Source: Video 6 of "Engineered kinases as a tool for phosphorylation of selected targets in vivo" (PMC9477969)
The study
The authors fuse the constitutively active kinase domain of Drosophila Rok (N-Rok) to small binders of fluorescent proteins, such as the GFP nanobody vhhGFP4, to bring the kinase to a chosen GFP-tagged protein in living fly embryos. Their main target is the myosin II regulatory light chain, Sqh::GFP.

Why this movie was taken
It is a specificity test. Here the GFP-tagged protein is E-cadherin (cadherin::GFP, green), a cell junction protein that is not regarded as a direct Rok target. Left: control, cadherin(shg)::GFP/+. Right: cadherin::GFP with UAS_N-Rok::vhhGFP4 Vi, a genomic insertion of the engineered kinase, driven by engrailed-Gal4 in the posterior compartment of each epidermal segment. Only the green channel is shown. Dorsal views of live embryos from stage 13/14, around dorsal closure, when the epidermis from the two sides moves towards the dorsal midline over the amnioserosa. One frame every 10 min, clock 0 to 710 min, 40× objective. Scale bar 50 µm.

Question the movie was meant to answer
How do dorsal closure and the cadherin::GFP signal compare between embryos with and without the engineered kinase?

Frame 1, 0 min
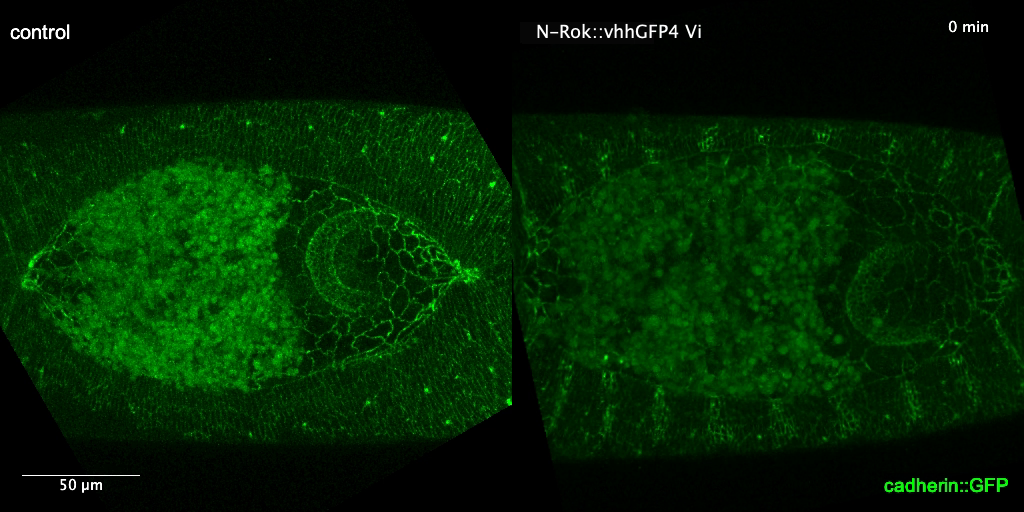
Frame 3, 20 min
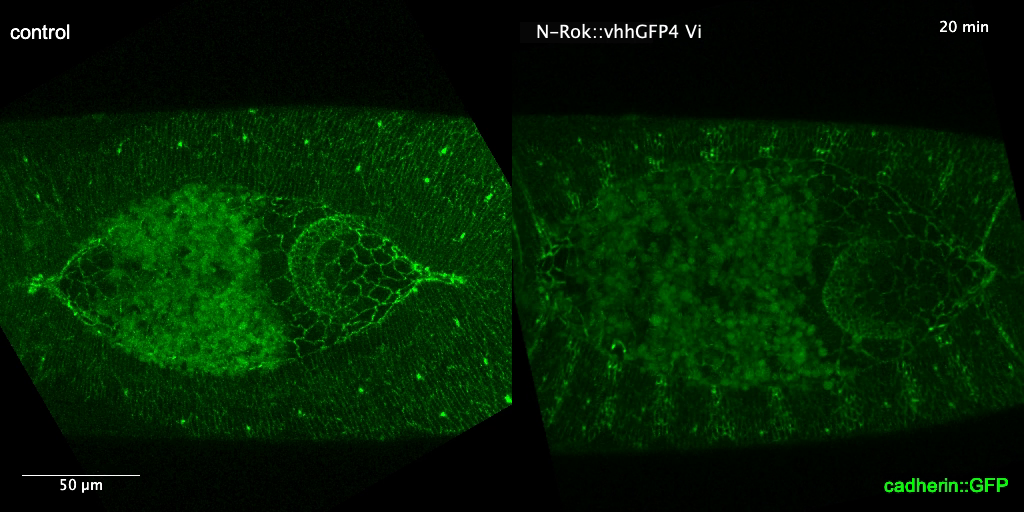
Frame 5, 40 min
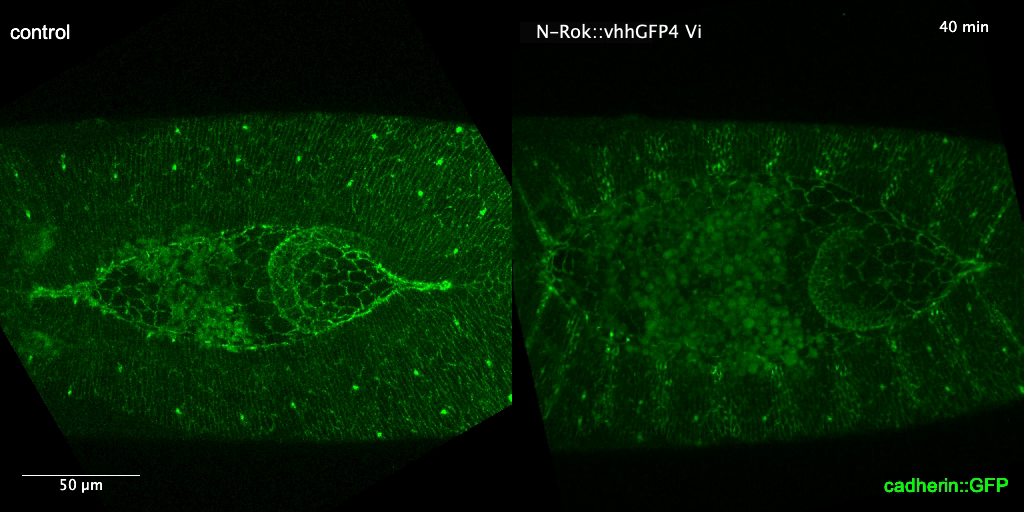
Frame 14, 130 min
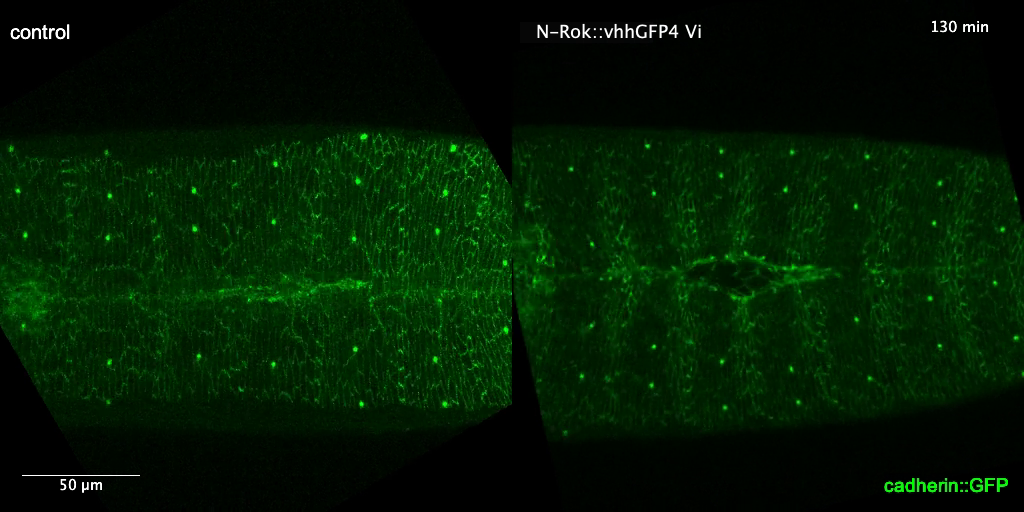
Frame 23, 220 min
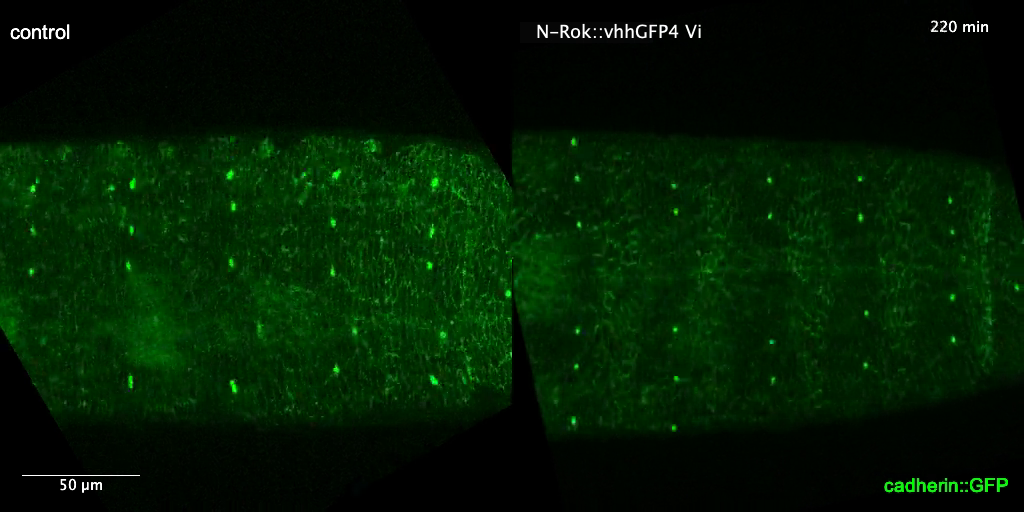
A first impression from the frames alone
Cadherin::GFP is stronger in the kinase stripes from the first frame and stays so for over 11 hours. Seen: stripes of stronger junctional signal are present at 0 min, travel with the flanks, join in register across the midline and return in every rest period to 700 min. The control has only faint bands, even when its outlines are clear at 460-490 min. Inference: a supposed non-target responds to the binder or kinase. Nanobody binding may brighten GFP or slow cadherin turnover, or junctional Rok may activate nearby myosin and crowd or reinforce junctions. For a specificity test this matters: closure is spared, but the cadherin signal is not neutral.

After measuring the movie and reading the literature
GFP-binding tool brightens tagged cadherin in stripes
The bright cadherin stripes in the one kinase embryo shown are real, but they are best explained by the GFP-binding part of the tool making GFP glow more strongly, as the authors suggest in this video's legend; that cause was not tested directly on cadherin.

The decisive tests on cadherin are missing: I found no embryo with cadherin::GFP and binder alone or kinase-dead protein, and no GFP-independent cadherin stain of the stripes. What follows separates what is seen from what is inferred.

Seen: in the one kinase embryo, cadherin::GFP is brighter in segmental stripes than between them. Contrast exceeds that of the one control in 65 of 71 frames: 11 of 12 early frames after correcting for slant and 54 of 59 later ones. Median ratios are 1.67 against 1.04 in frames 1-12, about 1.9 against 1.13-1.23 in frames 13-45, and 1.73 against 0.96 in frames 62-71. In frames 46-61 the stripes often fade to below 1.2, so the pattern lasts 11 hours with gaps. Weak native banding in the control may add a little.

Seen in other movies, on myosin light chain rather than cadherin: nanobody alone gives GFP stripes in 18 of 18 sampled frames (median 2.35), kinase-dead protein with nanobody in 18 of 18 (1.51), active kinase without nanobody in 0 of 18 (0.96), and no construct in 0 of 18 (1.03). Each is a single embryo, but Fig. S1 and Fig. 2 d show the same in more. On that target the binder suffices and the kinase alone does not.

Inferred: the same happens on cadherin. The nanobody raises eGFP fluorescence 1.47-fold in vitro, and another reagent raises GFP signal on membranes up to fourfold, though only 1.1-1.5-fold on cells. The observed 1.9 is above the 1.47 figure, so extra protein, slower turnover or native cell packing may contribute. Brightness alone cannot separate these.

The idea that junctional Rok activates myosin has little support. The authors report no rise in phospho-Sqh in the cadherin stripes, n = 6. Late stripe cells measure smaller in 8 of 8 frames, but so do control bright columns in 5 of 5. Between embryos, kinase stripes are no brighter than the control's brighter columns and the tissue between them is dimmer, with settings unknown.

The finding is in the source paper. The Video 6 legend asks viewers to note the enhanced signal and attributes it to GFP binding; the Results and Fig. S4 c-d repeat it. The nearest outside paper is Harmansa 2017. Only the time course and size measured here are additional, for one embryo. The first reader's binder hypothesis is supported; the claim that the specificity test is compromised is not shown, since brighter GFP is not evidence of more cadherin.

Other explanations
(1) Native segmental pattern of small cells with bright outlines. For: control ratio 1.13-1.23 in frames 13-45, up to 1.55-1.71 in a biased measure. Against as sole cause: control 1.04 in frames 1-12 and 0.96 in frames 62-71. About 6% as main cause; likely a minor part.
(2) Binder alone stabilises the tagged protein or slows its turnover. Not excluded: binder alone on Sqh gives 2.35, above the in-vitro optical gain, and brightness cannot separate more protein from brighter protein. About 6%.
(3) Junctional Rok activates myosin and reinforces or crowds junctions. For: late stripe cells measure smaller in 8/8 frames (area 166-227 against 227-275 px within a check's range, width 12-15 against 15-18 px). Against: control bright columns are also smaller in 5/5 frames (166-212 against 210-266 px); dim inter-stripe cells may merge in segmentation; p-Sqh reported flat. About 2%.
(4) Display or bleed-through artefact: one within-frame pattern in a green-only channel, repeated in Fig. S4 c and d. About 1%.

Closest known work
PMC9477969, the source (opened): same observation and same explanation; does not quantify or time the cadherin stripes. PMC5388529, Harmansa 2017 (opened): nearest outside paper; vhhGFP4 raises eGFP fluorescence 1.47-fold in vitro and the authors correct for it in vivo; different tissue and targets. PMC7753935 (opened): an anti-GFP nanobody changes GFP brightness, apparent number and mobility; purified protein, vesicles and cultured cells. PMC4760304 (opening only): p120-catenin and E-cadherin endocytosis, background to rival 2. What is left as new: only the size and time course of the contrast in one embryo.

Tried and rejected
First contrast measure without adequate puncta masking: control ratios of 1.3-1.9 from columns of bright spots; replaced. Column averaging on the slanted early flank failed in frames 9-12 (0.79-1.04); slant-corrected version works in frames 1-7 but stays weak in 8-12. First cell-size test, 234 against 344 px, shrank with local contrast normalisation and the control showed the same tendency; shift-null 0.00-0.15 late kinase, 0.02-0.39 control, so no kinase effect on cell size is claimed. Absolute comparison between embryos dropped because scaling is unknown. p-Sqh was judged by eye and from the text, not measured.

